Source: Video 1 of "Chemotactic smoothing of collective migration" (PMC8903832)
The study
The authors 3D-print dense populations of Escherichia coli in chosen shapes inside a transparent porous medium of jammed hydrogel particles soaked in rich liquid medium, then film them. L-serine is the main nutrient and chemoattractant. Cells cannot enter the particles and can swim only through the pores between them. The authors vary the wavelength of the printed shape and the pore size.

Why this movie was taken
It is one experimental condition, an undulated cylinder about 1 cm long printed with a wavelength of 0.8 mm and a mean pore size of 1.7 µm. Cells constitutively express GFP in the cytoplasm (green). GFP needs oxygen to fold properly, so cells without oxygen can be dark. Single panel: each frame is a maximum intensity projection of a confocal stack, seen from below, showing a section of the population; intensities are displayed on a logarithmic scale. The printed clock runs from 0 to 900 min, about 10 min between frames. Scale bar 500 µm.

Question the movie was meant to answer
How do the position and shape of a bacterial population printed with an undulated outline change over time?

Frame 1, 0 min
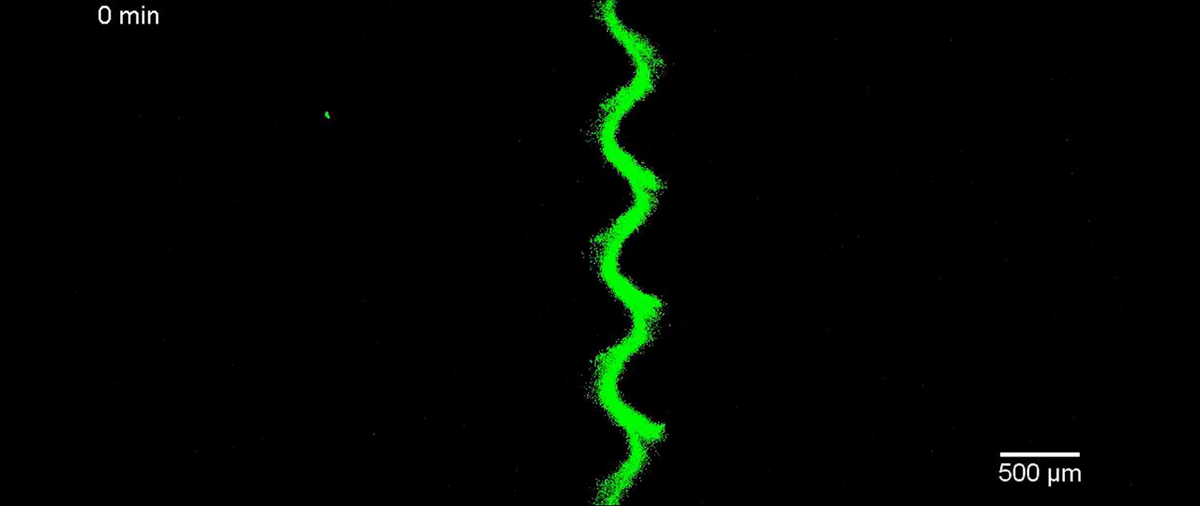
The population is a dense, motile *E. coli* culture packed into the pores of a jammed hydrogel, where each cell can swim only in short hops before the particles trap it and it must reorient. Cells sense L-serine through the Tsr receptor, which acts through CheA and CheY to set how often the flagellar motors switch and so biases their wandering up a serine gradient. The cells make that gradient themselves: they eat the serine around them while the surrounding medium stays rich, so chemotaxis should carry them outward while the best-fed cells divide. The experiment asks whether a front built this way keeps, amplifies or erases an imposed undulation, since cells at bulges and in recesses meet different nutrient supplies and gradients.

At the start the population still holds its printed shape, a continuous band roughly 100–150 µm wide with bends repeating about every 0.8 mm, and almost no cells lie in the gel on either side. Sparse cells fringe the outer bends; these were probably scattered by printing, though early dispersal is possible. GFP is bright throughout the band, so its cells carry mature fluorophore made while oxygen was available; the log display hides density differences inside it. No organised front has formed yet.

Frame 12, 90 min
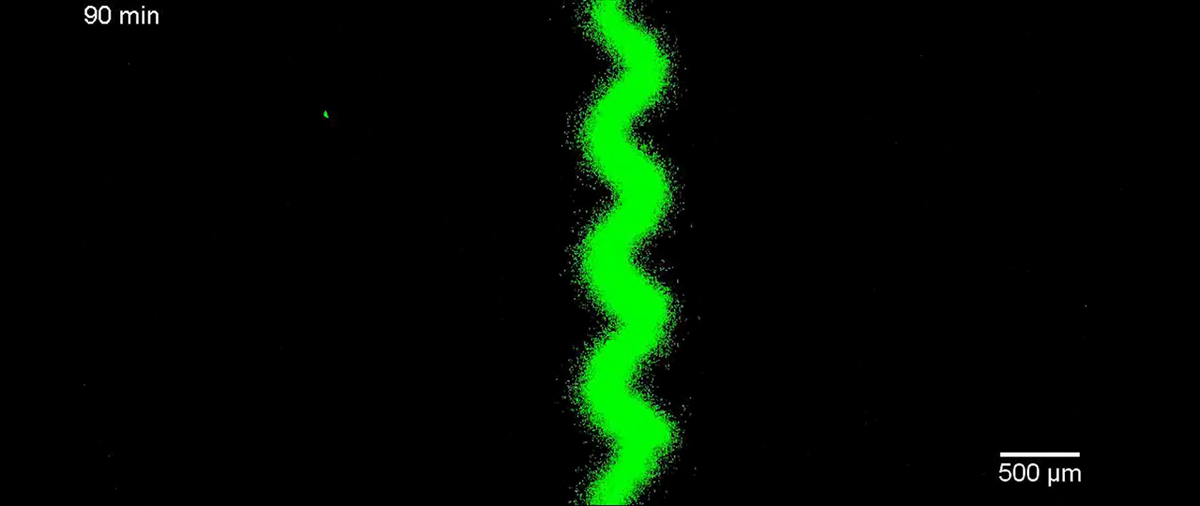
The population is leaving its printed outline on both flanks, and it is keeping the undulation as it goes. The band has thickened steadily to roughly 330–380 µm, about two and a half times, with edges moving out around 100–120 µm in 90 min. Growth probably adds cells, since rich medium would allow a doubling or so, but the loose fringe of separate cells along the whole outline points to swimming through the pores rather than a mass pushed outward by division. Undirected hopping and chemotaxis up a young serine gradient would look similar here, and the log display makes newly dense edges look as full as the core.

Cells advance into the recesses at least as fast as from the bulges, so the large bends stay in register and lose only about a tenth of their amplitude. Part of that loss is local: spreading has blunted most of the small printed spurs, though the lowest bend is still pointed. No distinct travelling front has separated from the core. GFP looks uniformly bright, but almost the whole core now sits at the display ceiling, so moderate dimming of an oxygen-starved interior would not show.

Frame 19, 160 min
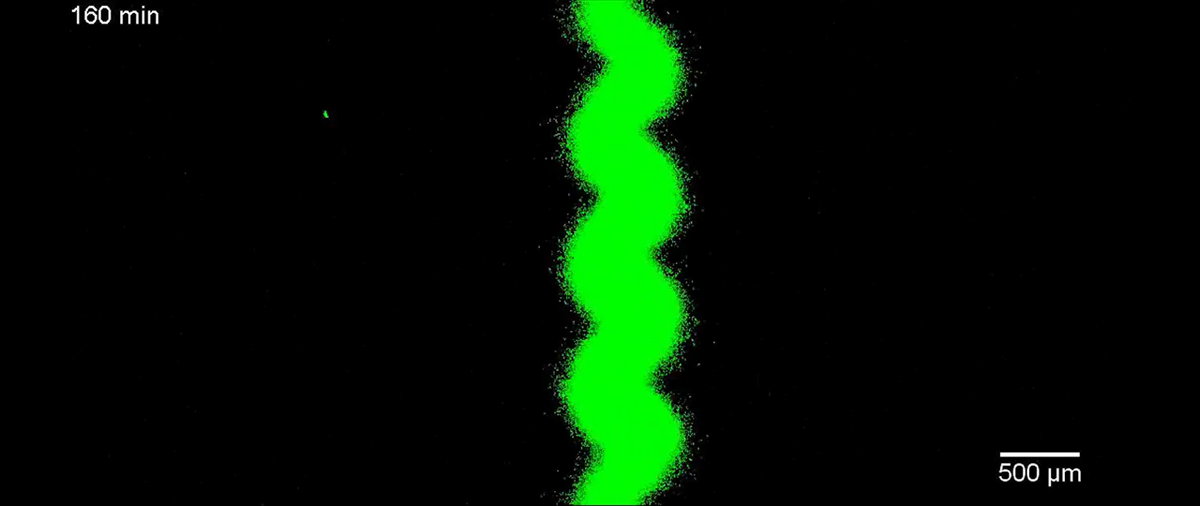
The population has begun to erase its undulation, because cells now fill the recesses faster than others extend the bulges. Over 70 min the recess edges advance roughly 115–130 µm against about 90–100 µm at the bulges, so the outline loses about a tenth to a fifth of its amplitude while the band widens to about 550 µm. Expansion speeds up after about 120 min, and the loose fringe narrows into a crisper edge, probably because division and collective movement up a steepening serine gradient fill it in.

Broad, rounded bulges now meet at tight notches. Part of this is geometry: a front moving perpendicular to itself converges from both sides of a recess. Faster chemotactic drift there would add to the smoothing, perhaps because cells at bulges already sense serine near the limit of their receptors, but these frames cannot separate the two. GFP stays at the display ceiling throughout the core, so an oxygen-starved centre is neither seen nor excluded.

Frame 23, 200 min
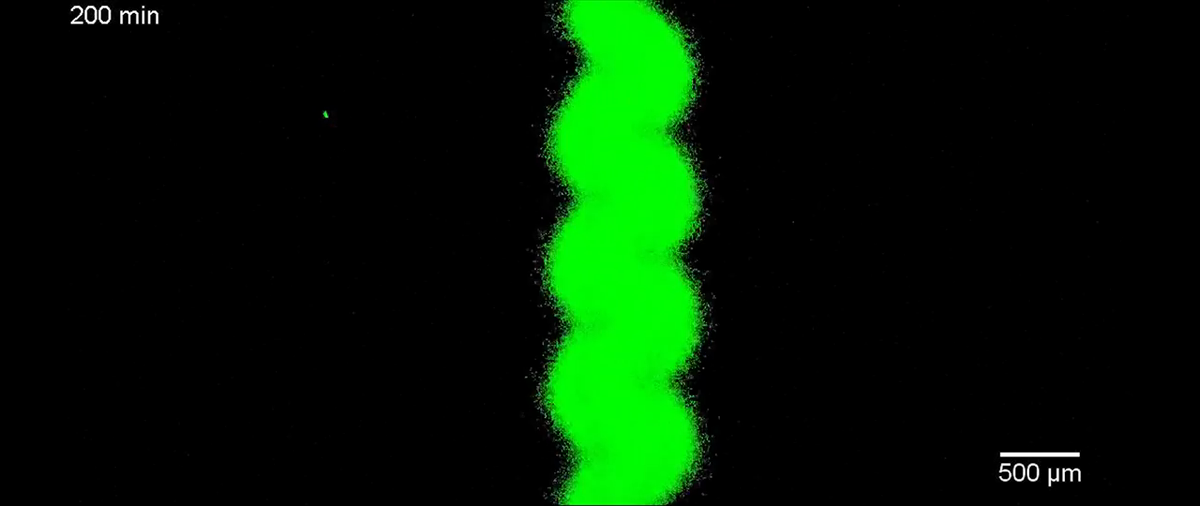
The population is now expanding as collective fronts on both flanks, and smoothing has accelerated. In 40 min the bulges advance about 80–105 µm and the recesses about 125–145 µm, nearly double the earlier pace for both, so the outline loses roughly another quarter of its amplitude as the band widens to about 750–800 µm. The undulation stays in register with the print and no new bulges appear, so the front is damping the imposed shape. The speed-up fits cells climbing a serine gradient steepened by their own uptake, with division adding to it.

From about 180–190 min, GFP is slightly weaker in patches just behind the notches, in gel the cells have only recently entered. Probably cells there are sparser: neighbouring flanks share that pocket's serine, exhaust it early, and the cells move on. Local oxygen shortage slowing GFP maturation is also possible. The bright core cannot decide between them, because its signal is at the display ceiling and mature GFP can outlast oxygen loss.

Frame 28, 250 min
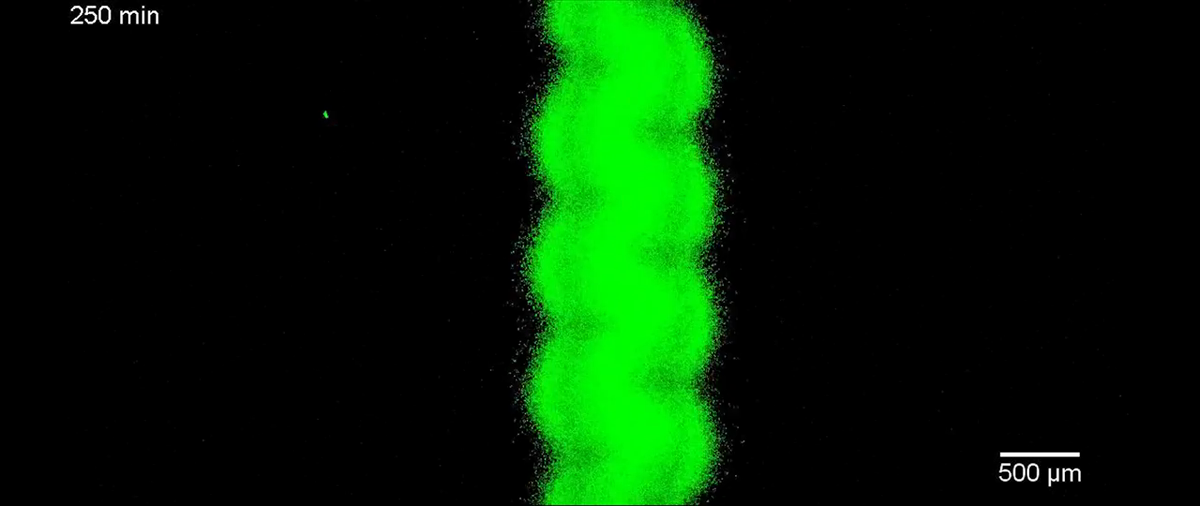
The population is splitting into two outward-travelling fronts and a core left behind. From about 220 min a faint, sparser lane opens roughly 200–240 µm behind the bulge edges, and by 250 min it joins the deepening dim patches behind the notches, setting off crescents of cells at the edge. This fits a chemotactic band: leading cells eat serine and climb the gradient they make, while cells behind, in depleted medium, lose that cue and stay. A model of E. coli in such media gives a pulse about 200 µm wide that sheds cells at its rear (PMC9119553). The core keeps the printed bends even as the outer edge loses them.

Recesses advance about 130–140 µm against 100–110 µm at bulges. Both paces are somewhat below the burst of the last interval, but recesses still lead, so amplitude falls by a further fifth or so.

Sparser cells probably explain the lanes, though poor GFP maturation could contribute. The core is still at the display ceiling, so its brightness does not exclude starvation there.

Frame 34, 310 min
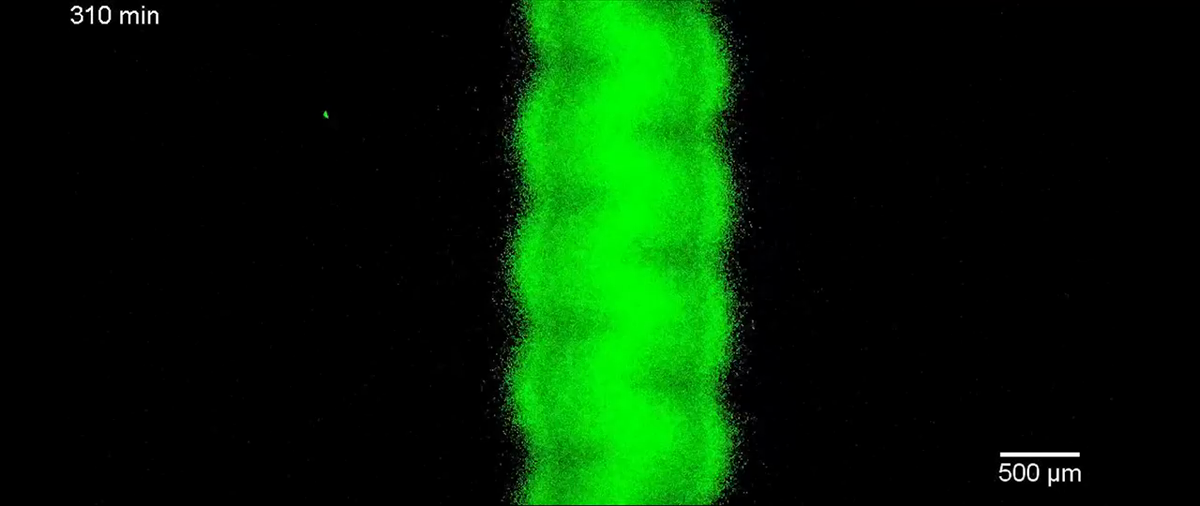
The population's two fronts keep travelling outward and smoothing, while the gel they have crossed loses signal. Over 60 min the bulges advance about 100–105 µm and the recesses 125–150 µm, slower than before. The outline therefore loses about a quarter of its amplitude, leaving shallow scallops still in register with the print. A slower pace gives no sign of runaway growth at the bulges.

The sparse lanes widen and merge into a continuous trailing zone, darkest behind the recesses. The leading bands hold their form at the bulges, with a crest about 120 µm and a trough a little over 200 µm behind the edge, as expected if cells join and leave each band at similar rates. The core narrows but keeps the printed bends, so cells left behind still record the original shape.

Gel behind the bulges that was bright at 250 min dims in place, so the trailing region is not just a static remnant. Probably some cells leave outward while the rest, short of serine, barely divide to replace them. Lower fluorescence per cell in low oxygen could also contribute, and GFP alone cannot separate these.

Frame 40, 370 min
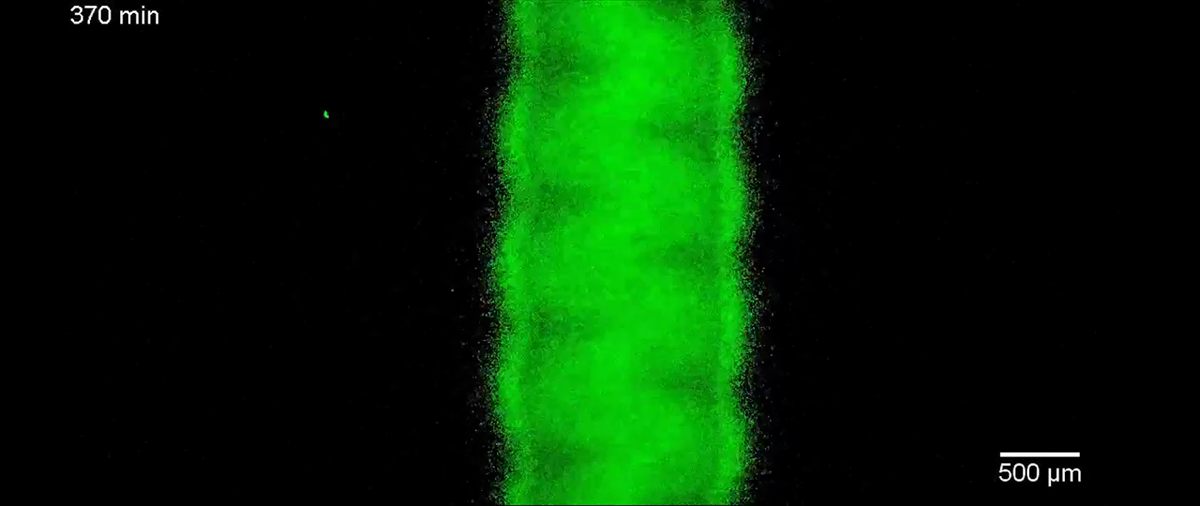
The two fronts keep erasing the undulation as they travel outward, and the core is now losing the signal that set it apart. Recesses advance roughly 110–130 µm against about 100–110 µm at the bulges, slightly slower than before, so about another quarter of the amplitude disappears. Steady travel fits leading cells still finding fresh serine and renewing their gradient; each band keeps its crest about 110–120 µm behind the bulge edge.

Behind them, the core dims in place. The fall becomes visible from about 310 min, once the signal leaves the display ceiling, and is clearest from about 340 min, until the core stands only a little above the gel beside it. Cells dispersing from the core could even out density, but lower fluorescence per cell is also plausible, since crowded, starved cells with little oxygen would mature less new GFP. Dim patches behind the former recesses persist almost in place, so the interior still carries the print's rhythm. The core's record of the printed bends is weakening: its bright serpentine outline is now only faint.

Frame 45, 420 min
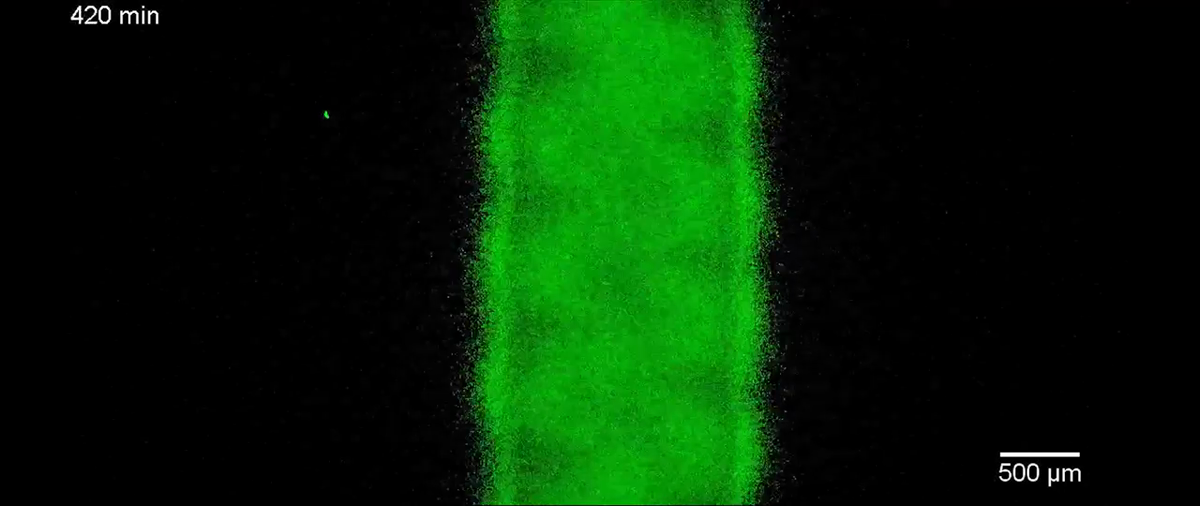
The two fronts are still travelling and flattening, while the whole interior loses GFP signal. Recesses advance roughly 100–120 µm in 50 min against about 95–110 µm at the bulges: their lead has nearly gone because only shallow ripples, still in register with the print, remain. Leading cells are evidently still finding fresh serine and renewing the gradient they climb, and their bands stay brighter than the gel just behind them, though they too look somewhat dimmer.

The core dims steadily, and by 410–420 min parts of its centre are darker than their surroundings. Because the neighbouring gel dims as well, cells spreading out of the core cannot be the whole explanation I suggested earlier. Lower fluorescence per cell now looks more likely: crowded cells short of oxygen would mature little new GFP, and acid from fermentation could also weaken existing GFP. Cell loss or bleaching remains possible. The dim patches behind the former recesses stay in place but contrast less, so the interior's record of the print is fading.

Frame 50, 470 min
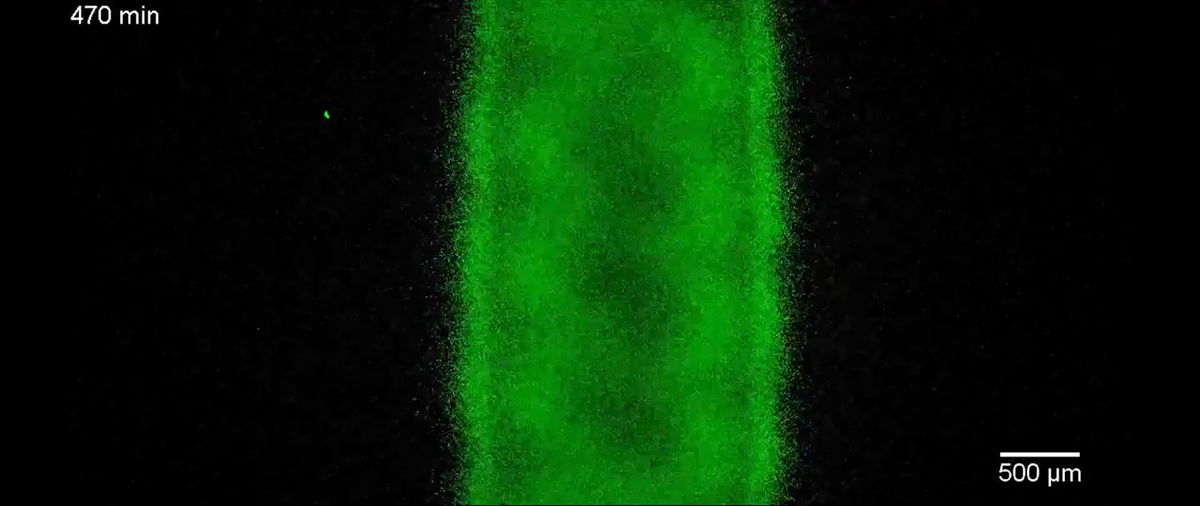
The two fronts are still moving outward and have nearly erased the undulation, while the interior loses GFP fastest along its midline. Former recesses advance roughly 130–140 µm in 50 min against about 90–130 µm at former bulges, widening the population to about 2 mm with only faint ripples. The leading bands are dimmer and their outer fringe is looser, yet the fronts have begun to speed up, from about 2 to 2.5 µm/min, so cells there still find fresh serine.

From about 440 min, dim central spots deepen and join into a lane several hundred micrometres wide. The projection keeps the brightest depth, so this signal has fallen throughout the imaged stack. The midline is farthest from fresh medium, which fits oxygen and nutrient shortage.

Stalled GFP maturation, which I favoured, cannot alone dim non-dividing cells that already hold stable GFP; acidification, protein breakdown, lysis or departure probably contributes. The darkest spots lie about one printed wavelength apart, so the print's rhythm is reappearing as a dark pattern rather than simply fading.

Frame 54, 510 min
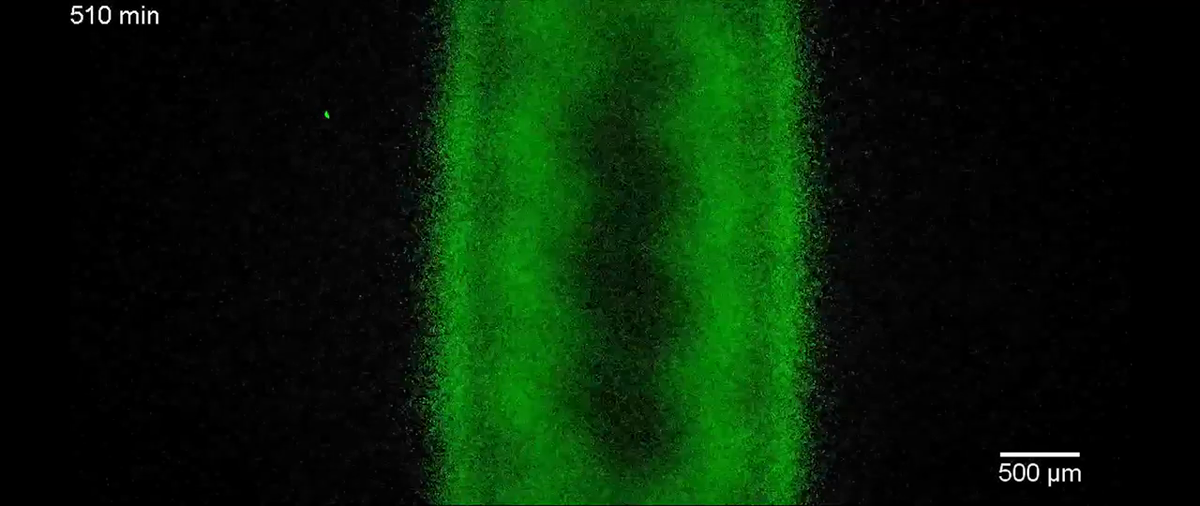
The population's interior is losing GFP along the midline while its two fronts keep travelling. In 40 min the central lane darkens sharply and widens to about 600–700 µm, although a weak signal there still exceeds that of cell-free gel. On a log display that is a large fold loss, too fast for slow hopping through pores to empty the lane. In other experiments E. coli stop swimming once oxygen runs out (PMC12541401), which makes departure less likely still. More likely many cells are still there but starved and short of oxygen, with acidification or lysis weakening their GFP, so dark need not mean empty. The lane's edges swell about once per printed wavelength, toward the former bulges: gel colonised earliest is darkening first, while gel behind the former recesses, reached some 50 min later, stays brighter.

Both fronts advance about 120–150 µm, a pace roughly a quarter to a third faster than before, widening the population to about 2.3 mm with nearly straight edges. Leading cells therefore still find serine, independently of the failing interior.

A brighter inner band now stands between each front and the lane, and appears to shift outward. Its inner side is dimming, so this could be a zone of still-supplied cells moving with diffusing oxygen and nutrients, or cells following a second attractant.

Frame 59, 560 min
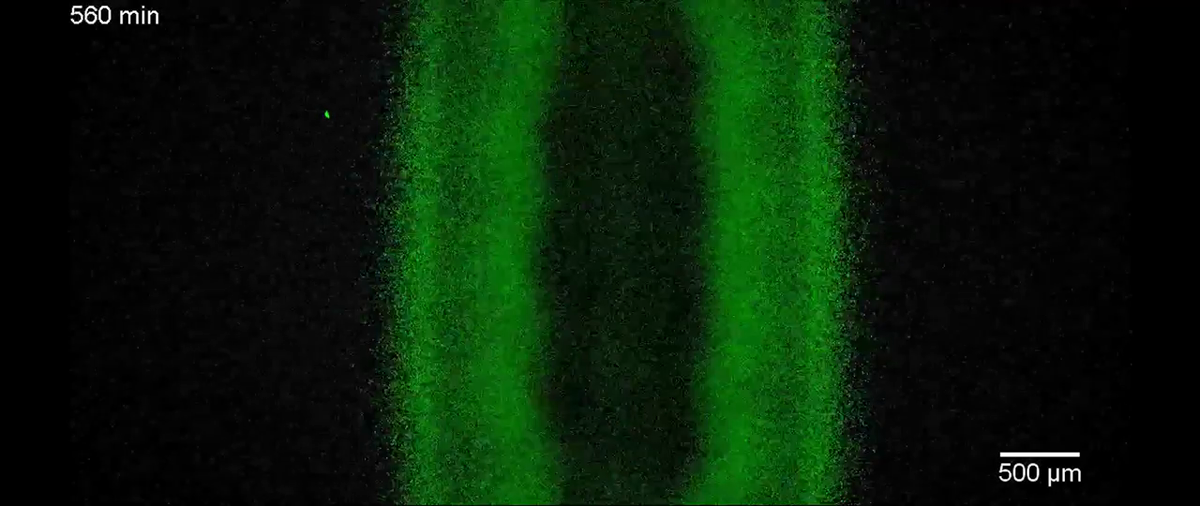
The population has become two outward-moving sheets of bright cells flanking a failed interior. The dark lane extends through the imaged section and widens to about 1 mm, its borders moving outward roughly 100–200 µm and becoming sharper and straighter. The swellings that recorded the print are now weak. The borders reach gel that the fronts crossed roughly five hours ago, which fits cells losing GFP once their local oxygen and nutrients have been exhausted for long enough. A faint residual speckle still fits dim cells rather than an emptied lane, though lysis remains possible.

Both fronts advance about 220–250 µm in 50 min, faster than before, and stay nearly flat, so leading cells still find serine and no bulge regrows. The inner bright band's crest shifts outward far less, so a dimmer trough widens behind each front while the lane eats into the band from inside. That weakens my second-attractant idea: the band is more likely a shrinking zone of still-fluorescent cells than a second travelling wave.

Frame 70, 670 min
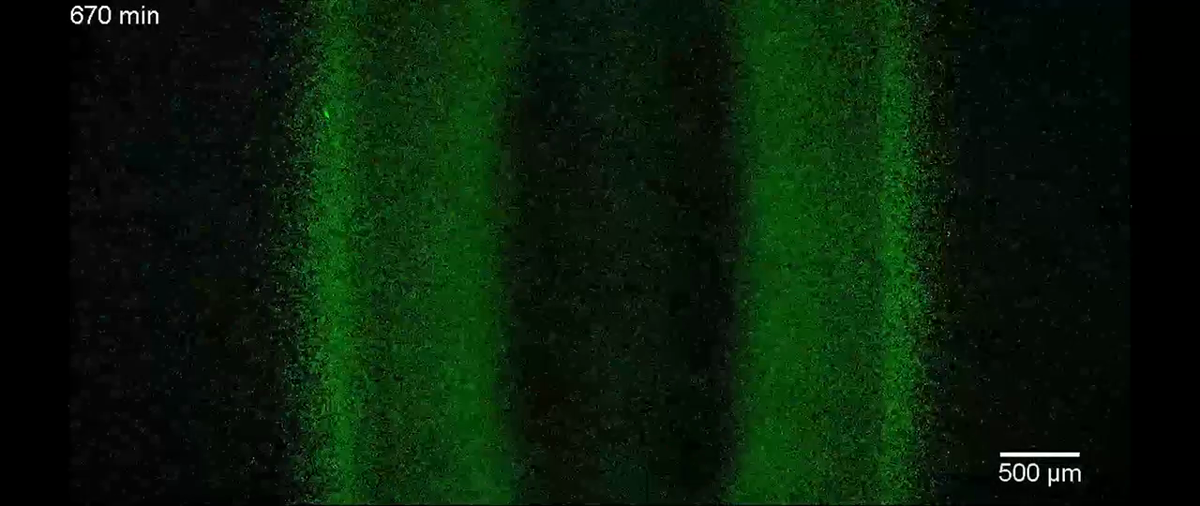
The population has settled into two nearly flat, chemotactic fronts that outrun the failing interior. Each advances about 500–550 µm in 110 min, close to its recent pace, widening the population to almost 3.9 mm; no undulation regrows. Leading cells still find fresh serine, and their steady speed suggests that growth replaces cells dropped behind. The leading bands dim somewhat, perhaps because cells spread over a larger cylindrical surface.

The dark lane's borders move only about 200–250 µm each, widening it to roughly 1.5 mm. Each fluorescent sheet therefore thickens by about 300 µm, and its inner bright zone no longer narrows: its crest moves outward roughly with the lane border. The border now lies where the front's edge passed about five hours ago, the same delay as at 560 min, and its slow pace of about 2 µm/min matches how fast the front was moving then. This fits cells that stay bright for a fixed few hours after the front depletes their surroundings, then lose GFP. A faint glow along the old midline, above both the lane beside it and the gel ahead, hints that dim cells remain there, although lysis or reduced fluorescence per cell cannot be distinguished.

